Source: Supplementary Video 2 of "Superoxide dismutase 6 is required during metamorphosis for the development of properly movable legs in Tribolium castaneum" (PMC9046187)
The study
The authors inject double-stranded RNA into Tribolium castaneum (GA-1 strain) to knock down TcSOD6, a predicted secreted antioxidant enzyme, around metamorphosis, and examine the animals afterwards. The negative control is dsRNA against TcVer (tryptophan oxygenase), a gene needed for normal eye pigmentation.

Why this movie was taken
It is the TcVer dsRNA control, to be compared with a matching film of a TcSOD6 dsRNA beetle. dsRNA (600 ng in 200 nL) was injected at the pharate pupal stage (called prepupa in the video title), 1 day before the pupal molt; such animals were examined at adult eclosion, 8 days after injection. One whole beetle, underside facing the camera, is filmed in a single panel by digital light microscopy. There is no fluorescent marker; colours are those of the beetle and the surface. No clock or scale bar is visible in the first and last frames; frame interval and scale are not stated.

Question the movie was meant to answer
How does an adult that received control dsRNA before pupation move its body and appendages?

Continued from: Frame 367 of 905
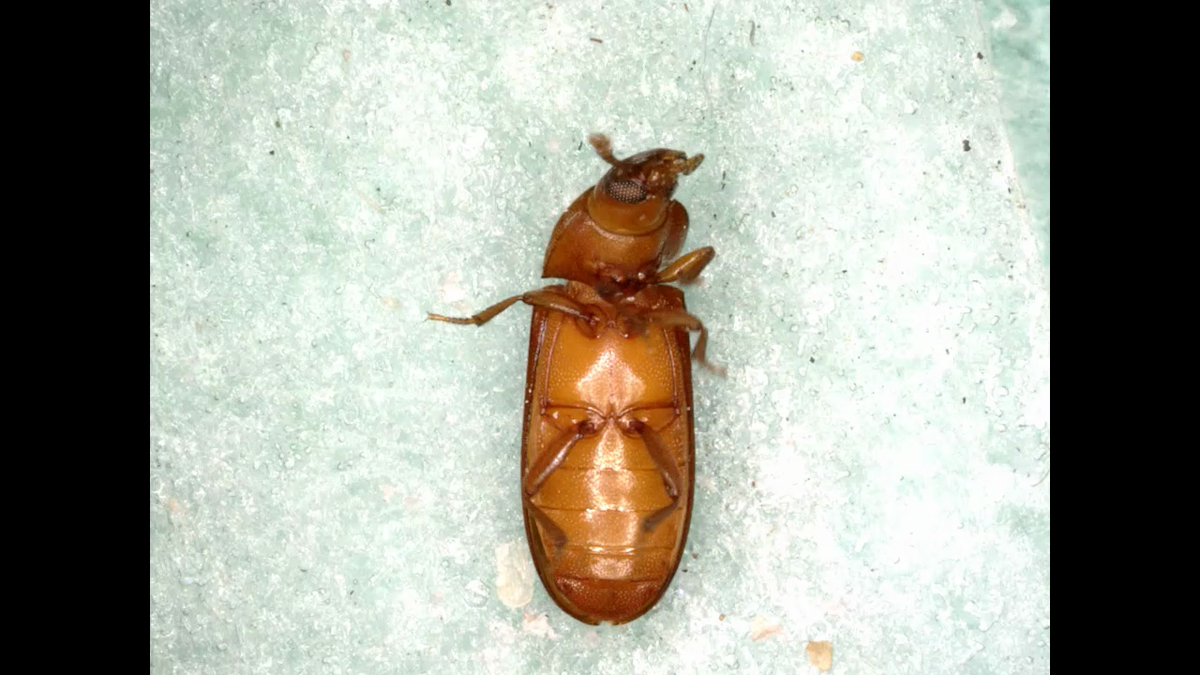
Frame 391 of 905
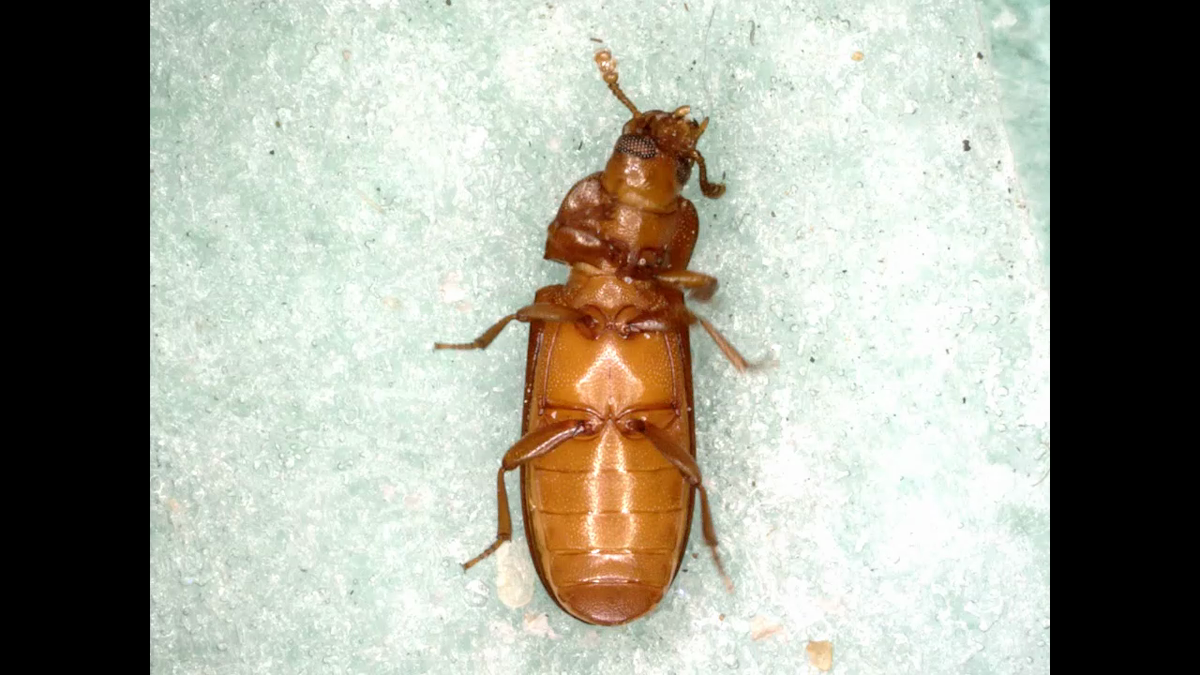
The control beetle ends this interval by rapidly lifting and extending its front end while it is still bent to the left, which probably means dorsal muscles of the neck and of the joint behind the prothorax pull without the sideways bend being undone. The head nods twice before this. Then, in the last step, the throat, both antennae and the membrane-like gap behind the prothorax come fully into view and the left eye reappears at its edge. Arching this way could press the head against the ground and help the beetle right itself. The abdominal tip brightened earlier, when the head was most tucked, so the two ends do not move strictly together.

The hind legs return to opposition: the right reaches out while the left is folded, both spread, the right folds while the left reaches out, and both end extended. The pairing in the last interval was therefore only temporary. The right middle leg folds as the right foreleg lifts over the prothorax, and swings back again just before a second lift, which keeps open a link between neighbouring segments. The beetle remains overturned.

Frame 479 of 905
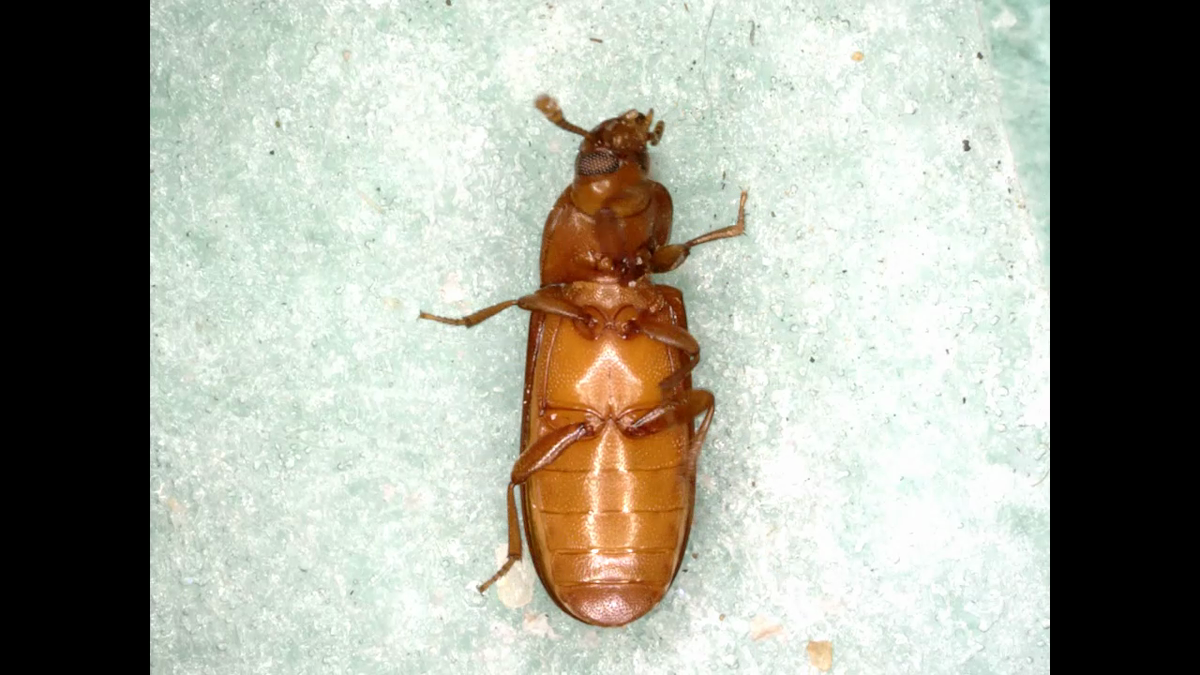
The control beetle's left legs now step in a repeating order. The left hind leg folds over the abdomen five times, about 19 frames apart, and as it opens the left middle leg folds back over the thorax, then reaches out while the hind leg folds again. The left foreleg tends to reach forward when the middle leg is folded. This resembles the back-to-front wave of walking insects; in a dung beetle rolling its ball, leg swings also run from hind to middle leg on each side (PMC7283283). Rhythm generators in neighbouring thoracic segments, coupled along one side, probably drive it even without ground contact. The right middle leg stays out for longer, with brief backward swings.

The extended front-end posture fades over the first 15 frames or so, but the bend to the animal's left holds for most of the interval, with the right rear corner of the prothorax clear of the elytra. In the last steps the front end swings back toward the body axis and closes that gap, again probably by a shift in muscle pull across the joint behind the prothorax. The abdominal tip darkens, exposing the elytral tips, then brightens as the front straightens. The beetle remains overturned.

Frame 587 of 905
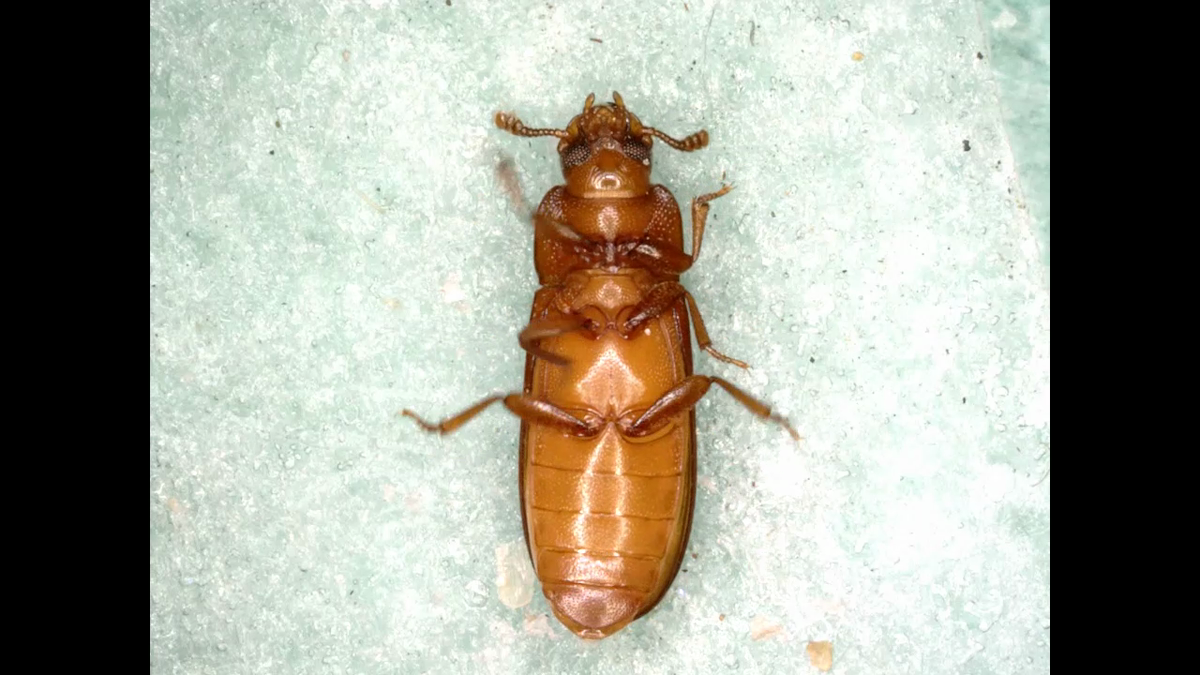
The control beetle briefly stops stepping and works its trunk instead, the first clear pause of nearly all its legs. Early on the front end is close to straight, with the throat and both eyes in view while the legs keep cycling; the head tucks and lifts again. It then tucks and the front end bends left, reopening the gap at the right rear corner of the prothorax. As the bend is undone, the head stays tucked, and the tail end reaches its furthest extent with a pale rim beyond the abdominal tip. The head then lifts, and the throat, mouthparts and middle thorax stay in view from about frame 571 to the end. From about 563 to 581 the forelegs are raised at both sides, the middle legs and left hind leg reach out and the right hind leg stays folded, all with little movement. The beetle may be bracing while the trunk pushes; the stepping circuits can evidently be held while trunk muscles act.

Stepping resumes at the end: the right foreleg lifts, the right middle leg folds, and the hind legs spread wide, as the abdominal tip brightens again. The beetle remains overturned.

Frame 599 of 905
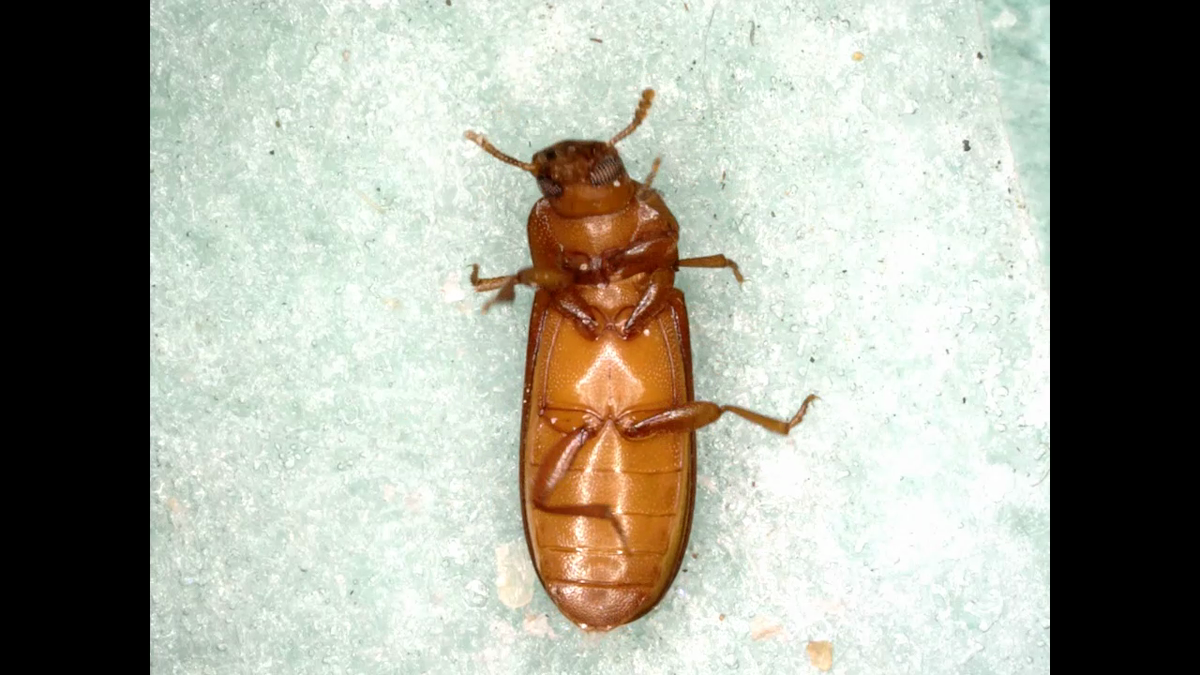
The control beetle gives up its arch and, for the first time in these notes, bends its front end clearly to its right. The lateral muscles around the prothorax can therefore bend it both ways, so the earlier leftward bias probably wasn't a one-sided weakness. The arch holds at first, then the head begins to tuck, pulling the mouthparts out of clear view. The head and prothorax swing right fastest at the end; the right eye narrows and more of the prothorax's left flank shows, so bending again seems to include twist. The hind body stays in place.

The right hind leg sweeps rearward as the tuck starts, then folds over the abdomen while its partner stays out. The forelegs briefly match, reaching forward together, before only the right sweeps back. The right middle leg unfolds quickly and joins the left in an outward hold. This mixture again supports flexible coupling between legs rather than a fixed walking pattern. The beetle remains overturned.

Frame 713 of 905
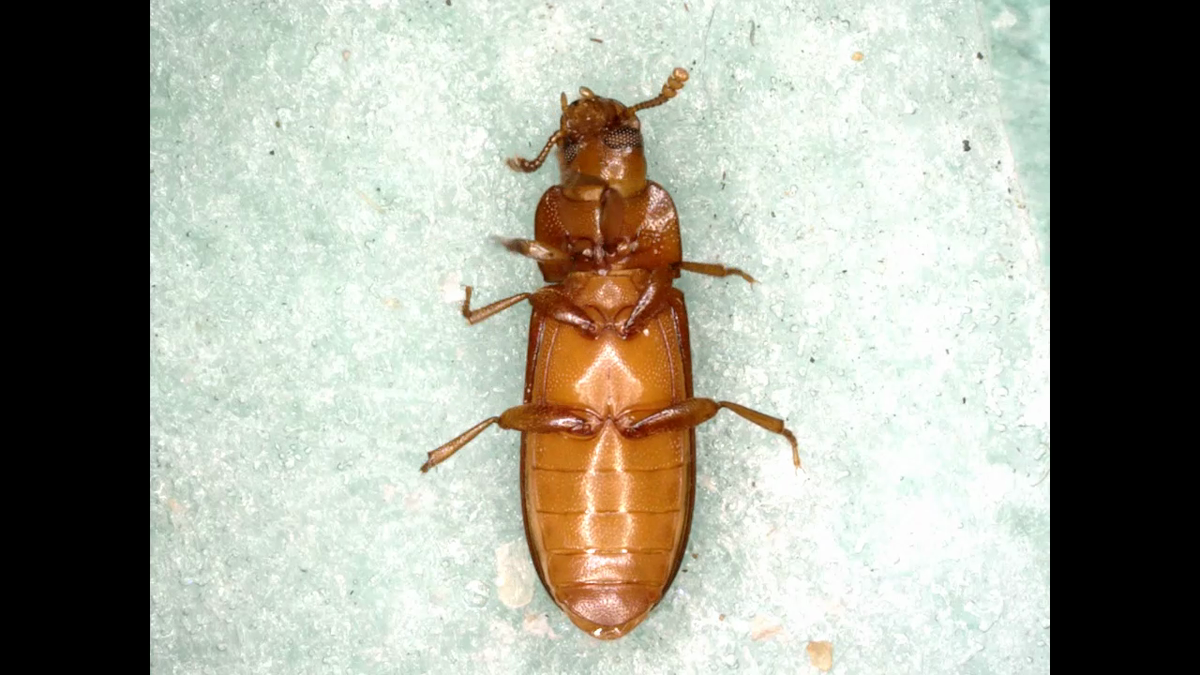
The control beetle settles into a bend to its right and repeatedly tucks and lifts its head while bent, so lateral and dorsal trunk muscles can probably be recruited separately or together. The head starts tucked, lifts while almost in line, tucks again, then extends to expose the throat and mouthparts as the front end bends right by about 10 to 12 degrees. It holds, tucks once more, re-extends and finally swings close to the body axis. The abdominal tip is bright at the tucks and dark at the late re-extension, yet bright again in the final extension, so the trunk's ends are only partly linked.

The right legs now do most of the stepping. The right hind leg folds over the abdomen and reaches out about seven times, and the right middle leg folds rearward and reaches out repeatedly. The left middle and hind legs mostly stay out, perhaps as a brace. The right foreleg sweeps back both when the head is tucked and when it is extended, so it shows no clear link with the head. The hind legs end spread wide, but the beetle remains overturned.

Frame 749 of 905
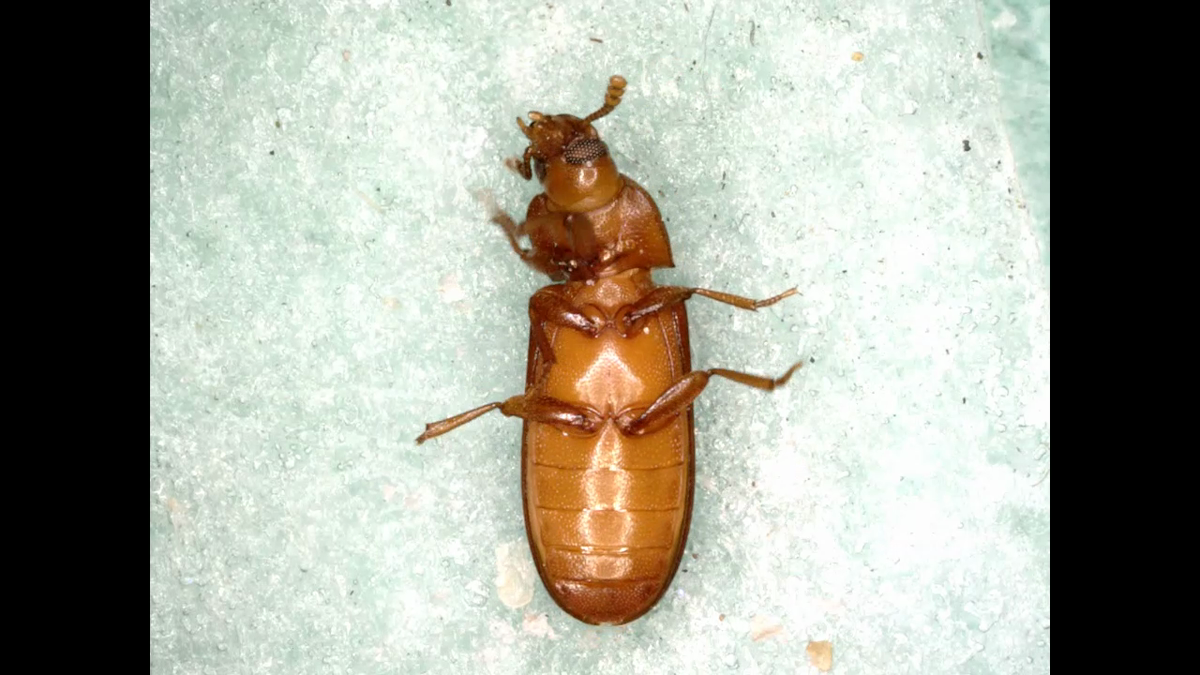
The control beetle's right legs move like walking legs: the hind leg folds over the abdomen while the middle leg is out, then unfolds as the middle leg folds. Both reach outward, and the same order repeats about 18 frames later. This hind-then-middle sequence is the one the left legs showed around frames 393 to 479, and it resembles the back-to-front wave seen in walking insects, so the thoracic circuits on either side can probably produce it. Two cycles in this interval cannot show how stable it is. The left hind leg mostly stays out, folding once at the knee, while the left middle leg swings rearward and outward.

The front end stays straight and extended through most of this, then bends quickly to the right, opening the gap at the prothorax's left rear corner and hiding the right eye. The abdominal tip darkens before the bend while the throat remains visible, again suggesting separate control of the trunk's ends. The beetle remains overturned.

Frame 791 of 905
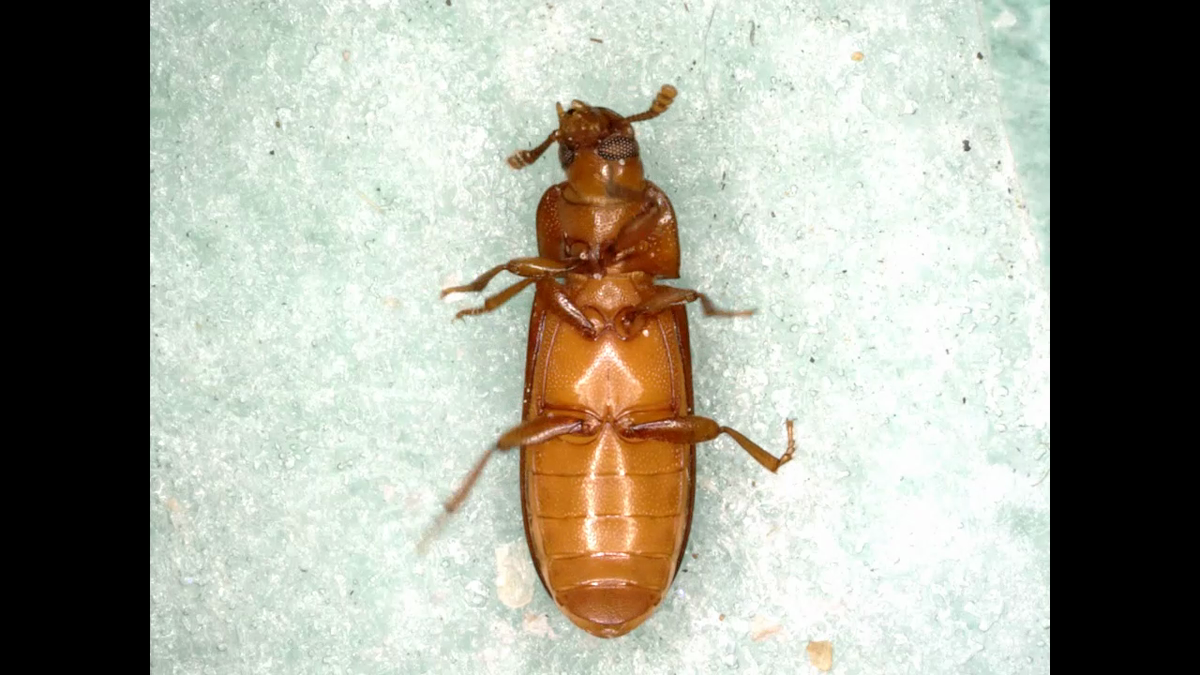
The control beetle repeats its right-side hind-then-middle leg sequence twice more, so a thoracic rhythm generator is now more likely than chance. Each time, the right hind leg folds over the abdomen while the middle leg reaches outward, then unfolds as the middle leg folds back, and both end up outside. The hind folds begin about 20 frames apart. During the second one the middle leg adds a quick extra fold and reach, so it can run faster than the hind leg. Meanwhile the left middle and hind legs stay out with only small swings, so the rhythm can run on one side while the other perhaps braces. The right foreleg cycles too, sweeping outward, forward, over the prothorax and out again, several times.

The rightward bend holds through most of this. The abdominal tip brightens first, then the head and prothorax extend, exposing the membrane behind the prothorax, before they swing into line and both eyes show. The trunk probably extends from the abdomen forward this time, but the beetle remains overturned.

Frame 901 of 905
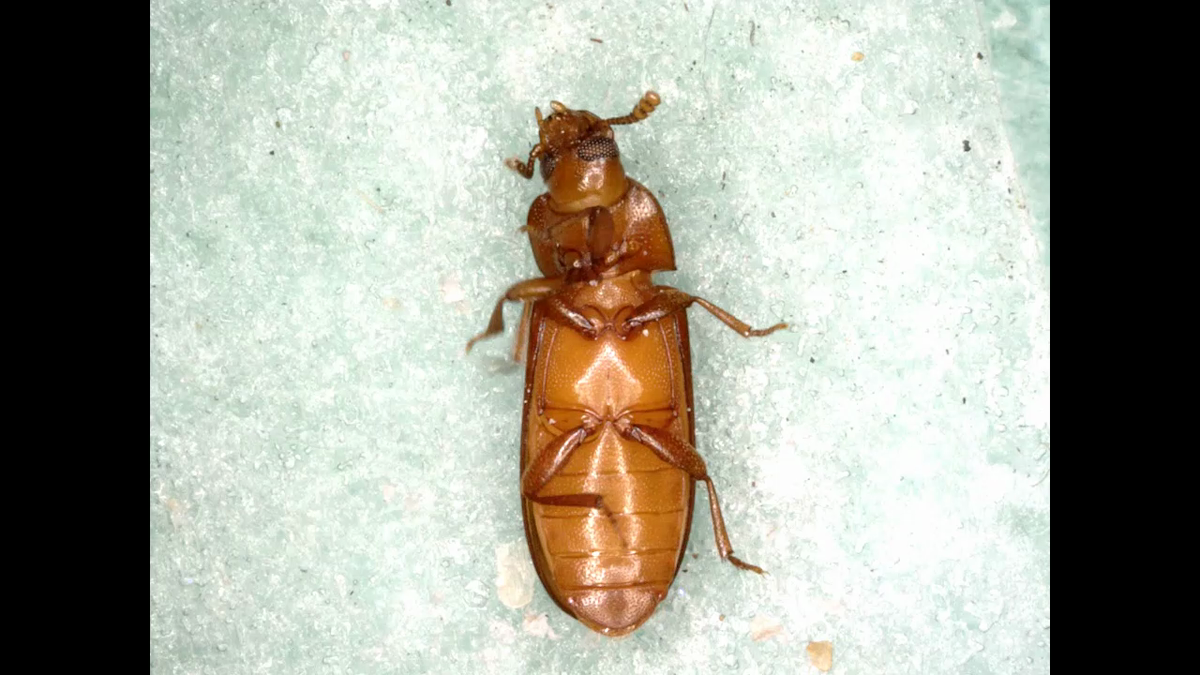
The control beetle's right hind leg keeps its rhythm to the end, folding over the abdomen six times about 18 frames apart, so the right-side cycle is steady rather than a passing pattern. Until about frame 863 the right middle leg usually folds back as the hind leg opens, the same hind-then-middle order, with one extra fold between. After that the middle leg speeds up and often folds while the hind leg is folded too, so each leg's rhythm generator probably has its own pace and the coupling between them can loosen. The forelegs keep cycling. The left middle and hind legs mostly stay out with small swings and may still brace.

The front end bends right, eases and bends right again, then straightens late on and finishes bent right. The abdominal tip darkens during the late straightening and brightens as the final bend begins, so the trunk's two ends seem linked here, by shared muscle action or by tilt.

The beetle ends still overturned but vigorous, with pale eye facets: a mobile baseline, from one animal, for the TcSOD6 comparison.

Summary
Thoracic motor circuits drive antagonistic muscles against jointed cuticle, and sensory feedback probably adjusts each stroke. This overturned control beetle, unable to grip, used that system to search throughout. Times are frame numbers, since the frame interval is unknown. By frame 91 all six legs were moving. The forelegs alternated over several reversals, about 12 to 14 frames per cycle (275–343), but sometimes moved together. On the left, around 300–330 and again from 393 to 479, the hind leg folded and then, as it opened, the middle leg folded, about every 19 frames in the later run. From about 563 to 581 nearly all legs paused while the trunk moved. Afterwards the right legs took over: the right hind leg folded about every 18 frames from 717 to the end, usually followed by the middle leg until about 863.

The head and prothorax bent to the animal's left in most intervals until about 555, straightening at times. They bent right by 599 and most often thereafter. Extensions exposed the throat, with the front end straight or bent, and may have helped it push. The hind body stayed almost in place, and the beetle never righted itself. It was still active as the film ended, with pale eye facets that fit TcVer knockdown; the eyes are dark in the matching TcSOD6 film.

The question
The control adult moves its head, antennae, prothorax and all six legs vigorously, over wide ranges and in repeated, ordered cycles, with no visible paralysis. Frames 1, 215 and 367 show changing leg postures and left or straight front-end positions; frames 599 and 901 show rightward bending and further leg postures. The movie answers clearly that this animal can move its body and appendages. It answers only partly how well: walking and flight are not tested, righting fails, and one animal without a time scale cannot give stroke rates per second or normal variation. A second TcVer control, injected after eclosion, moves about as much. In the matching TcSOD6 film the legs stay mostly folded over the body and image change between frames is about a fifth as large, although that beetle is paler and its legs show less contrast. That too is one animal.

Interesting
First, the hind body barely shifts and the elytra stay closed despite strong leg movement. The beetle may simply lack grip, may be held to the surface, or may not be using elytra to right itself. The second control is also on its back in every view checked, so the setup may matter. The observation is firm, the cause unknown. Filming from the side on smooth and rough surfaces, with untreated beetles, would help.

Second, hind and middle legs on one side repeat a back-to-front order without ground contact, first on the left and later on the right. Walking circuits probably keep running in an overturned beetle. I am fairly sure of the pattern, less of the cause. Joint tracking with leg-muscle recordings, with and without touch to the feet, could test it.

Third, bending and stepping switch sides together. Up to 479 the front end bends left and the right hind leg is out more of the time than the left; after 601 it bends right, the left hind leg is mostly out and the right legs cycle. The trunk bend and the stepping side may share one descending command, and the pause at 563–581 may mark the switch. Confidence is low from one switch in one animal. Longer films of many beetles could test whether the two always change together.

